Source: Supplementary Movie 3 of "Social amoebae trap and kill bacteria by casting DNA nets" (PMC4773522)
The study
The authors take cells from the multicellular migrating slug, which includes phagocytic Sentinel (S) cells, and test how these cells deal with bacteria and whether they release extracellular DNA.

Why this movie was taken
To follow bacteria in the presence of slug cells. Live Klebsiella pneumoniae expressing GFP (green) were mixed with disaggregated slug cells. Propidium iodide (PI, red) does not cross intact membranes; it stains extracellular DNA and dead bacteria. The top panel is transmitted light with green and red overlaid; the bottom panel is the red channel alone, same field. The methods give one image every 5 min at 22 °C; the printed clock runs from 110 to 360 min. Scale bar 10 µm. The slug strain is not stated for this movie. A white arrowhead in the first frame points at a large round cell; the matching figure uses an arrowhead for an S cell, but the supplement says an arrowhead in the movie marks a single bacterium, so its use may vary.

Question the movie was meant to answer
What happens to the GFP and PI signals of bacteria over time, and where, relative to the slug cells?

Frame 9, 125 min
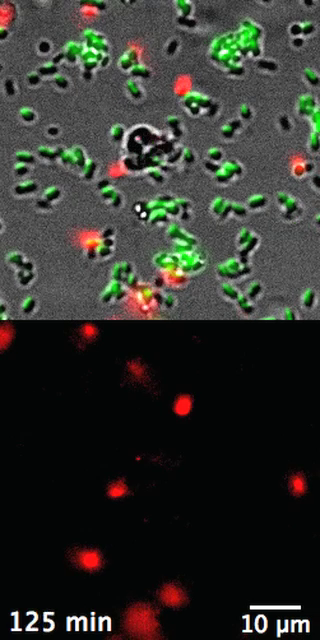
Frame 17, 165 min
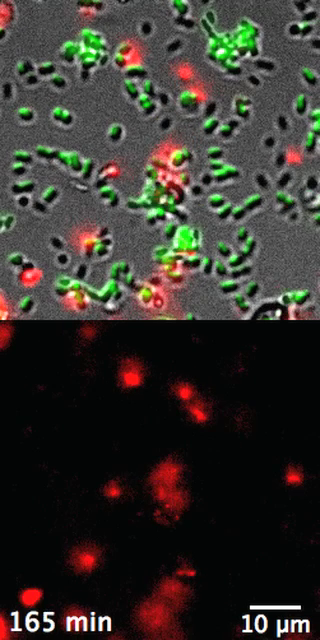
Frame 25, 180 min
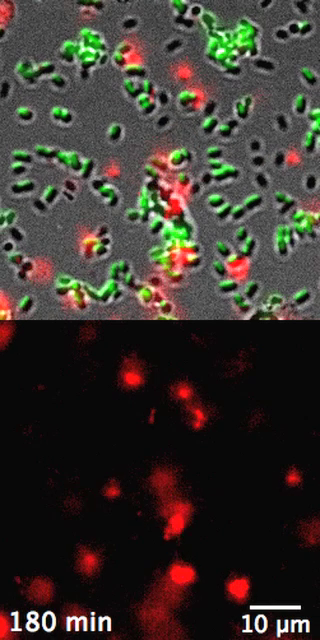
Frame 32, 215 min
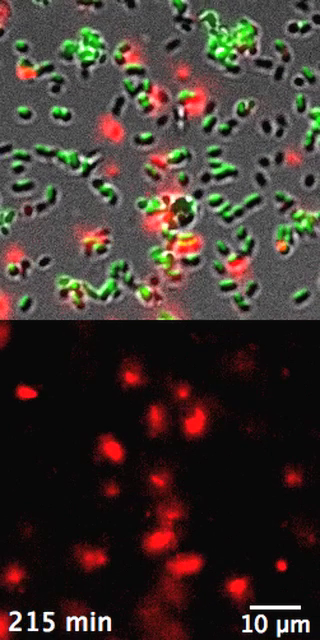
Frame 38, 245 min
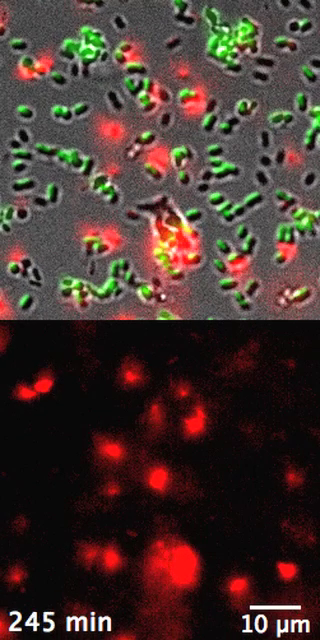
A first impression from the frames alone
Delayed lysis in places an amoeba or its DNA cloud occupied about 70 min earlier. Seen: the arrowed rod was at the amoeba margin by 125 min and ruptured at about 200-205. A second rod gained PI at about 215 and swelled to a round body by 225-230, within the region the PI cloud covered from about 145-165, after the cloud had faded there. Inference: contact or deposited material may injure bacteria slowly, so that lysis comes after the cell has gone. This could reconcile lysis far from visible amoebae with the lack of quick killing in PI-coated rods. With two cases and a roaming cell, coincidence is a serious alternative.

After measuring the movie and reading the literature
Bacteria burst regardless of earlier amoeba visits
Two bacteria did burst where an amoeba or its DNA cloud had been, but 13 of 16 later bursts in this one movie were at places with no recorded amoeba visit, and visited sites were no more common among bursts than chance predicts.

The decisive tests, an amoeba-free movie and a DNase-treated movie, are not available, so cause is untested. What can be tested, whether bursts favour earlier-visited places, came out against the finding.

The first reader saw two Klebsiella rods burst where an amoeba or its DNA cloud had been about 70 minutes earlier. Both bursts are real.

The arrowed rod is absent at 110-120 min and first seen at 125, close to the departing amoeba. It arrived after the cell had sat on that spot. It took up PI abruptly at 205, with no PI above background around it beforehand. Its GFP had slipped before the collapse, as the authors' Supplementary Fig. 2 also plots, but 11 of 43 measured rods lost more over the same hour.

The second rod swelled to a round PI-bright body between 215 and 230. The compact 145 min cloud lay just above it; PI reached it at 150 and was still well above background at 210. It burst inside a dimmed cloud, not after one had gone. Three GFP-positive sites in that cloud kept their green signal to 355 min.

Across the field I catalogued 19 rod-scale bursts outside amoebae. Of 16 from 165 min on, 3 had recorded earlier contact and 13 had none. Time-matched random rods predict 3.4 contacted, shifted tracks 3.8. Using all 19, or margins up to 15 px, gives the same answer. Two results lean the reader's way without reaching significance: contact 40-100 min earlier, 3 against 2.0 (P = 0.33), and a cruder table, 5 of 17 against 8 of 44, inflated by duplicates and amoeba passages. A threefold hazard is disfavoured; twofold is not excluded. Bursts also did not clearly cluster near earlier PI sites (7 of 19 against 4.8, P = 0.18).

The simplest account is field-wide lysis with coincidental overlap. Bulk controls in Fig. 2c,d still implicate slug-cell material, but say nothing about delay after contact.

Delayed lysis after contact is already known in Dictyostelium with P. aeruginosa, and bacteria can explode with no phagocyte involved. Nothing new is demonstrated.

One caveat remains useful: the paper's showcase 'extracellularly killed' bacterium appeared beside an amoeba at 120-125 min and had no visible DNA coat before lysis, so this one rod does not by itself show killing by a DNA trap.

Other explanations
1. Slow injury by contact or deposit (first reader), about 10%. For: the arrowed rod stood at the amoeba margin; the second rod sat in PI material for 65 min; the 40-100 min window leans the right way (3 vs 2.0). Against: no significant excess; three cloud neighbours survived; the arrowed rod had no visible PI coat; its GFP decline is ordinary among 43 rods.

2. The arrowed rod was left or expelled by the amoeba, already damaged: about 12%, for this rod alone. For: it appears at the retreating edge between 120 and 125. Against: no GFP at that spot at 110-120; other rods arrive unaided, e.g. (62,115) at 140, which keeps its GFP.

3. Spread from neighbouring burst debris. For: 7 of 19 bursts lie within 25 px of an earlier PI site. Against: chance gives 4.8 (P = 0.18), and both named rods are 37-42 px from earlier catalogued sites. Not supported, not excluded.

4. Imaging artefact. Unlikely: small drift, duplicate frames identified, red jumps from about 24 to 255 locally. Saturation limits burst size, not timing.

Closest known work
PMC13695109 (opened) is nearest. Vegetative D. discoideum touches P. aeruginosa, leaves, and 'a few minutes after' it lyses; survival is timed from contact (n = 180; about 10% of wild type lysed). Secreted proteins alone lyse sensitive mutants within 2 h. It cites Ayadi et al. 2024 for AplA and NoxA (not opened). Same: lysis of un-ingested bacteria after contact, and by soluble factors. Differs: bacterial species, vegetative cells, no DNA cloud.
PMC4773522 (source, opened): same movie and arrowed rod; no delay analysis.
PMC4834629 (opened): P. aeruginosa rods round up and explode through a prophage endolysin with no phagocyte; resembles the rounding second rod, different species.
PMC7886984 (abstract opening only): Dictyostelium extract lyses K. pneumoniae only at very acidic pH, which weighs against a simple soluble cause here.
PMC4937021 (opened at keywords) and PMC13399256: no delayed extracellular killing in the passages returned.
Left as new: nothing demonstrated; only an untested Klebsiella/sentinel-cell version of a known kind.

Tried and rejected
An automated red-jump detector gave many false events from moving amoeba PI, so bursts were checked in strips. A fixed list of 61 rods resident at 125-150 min gave bursts in 5 of 17 contacted and 8 of 44 uncontacted. That leans toward the reader, but the contacted five include the second rod twice, an amoeba passing (187,153) and a spot beside the amoeba mass (172,229), so the time-matched null replaced it. A 5-px maximum for the second rod's GFP was contaminated by its neighbour; a 2-px window was used. I first took the arrowed rod's early GFP loss as special against one distant rod; the 43-rod comparison did not bear this out. Neighbour-to-neighbour spread was tested: 7 of 19 against 4.8, P = 0.18. Tests that cannot be run here: amoeba-free and DNase-treated movies, blind outlines, and replicate movies.

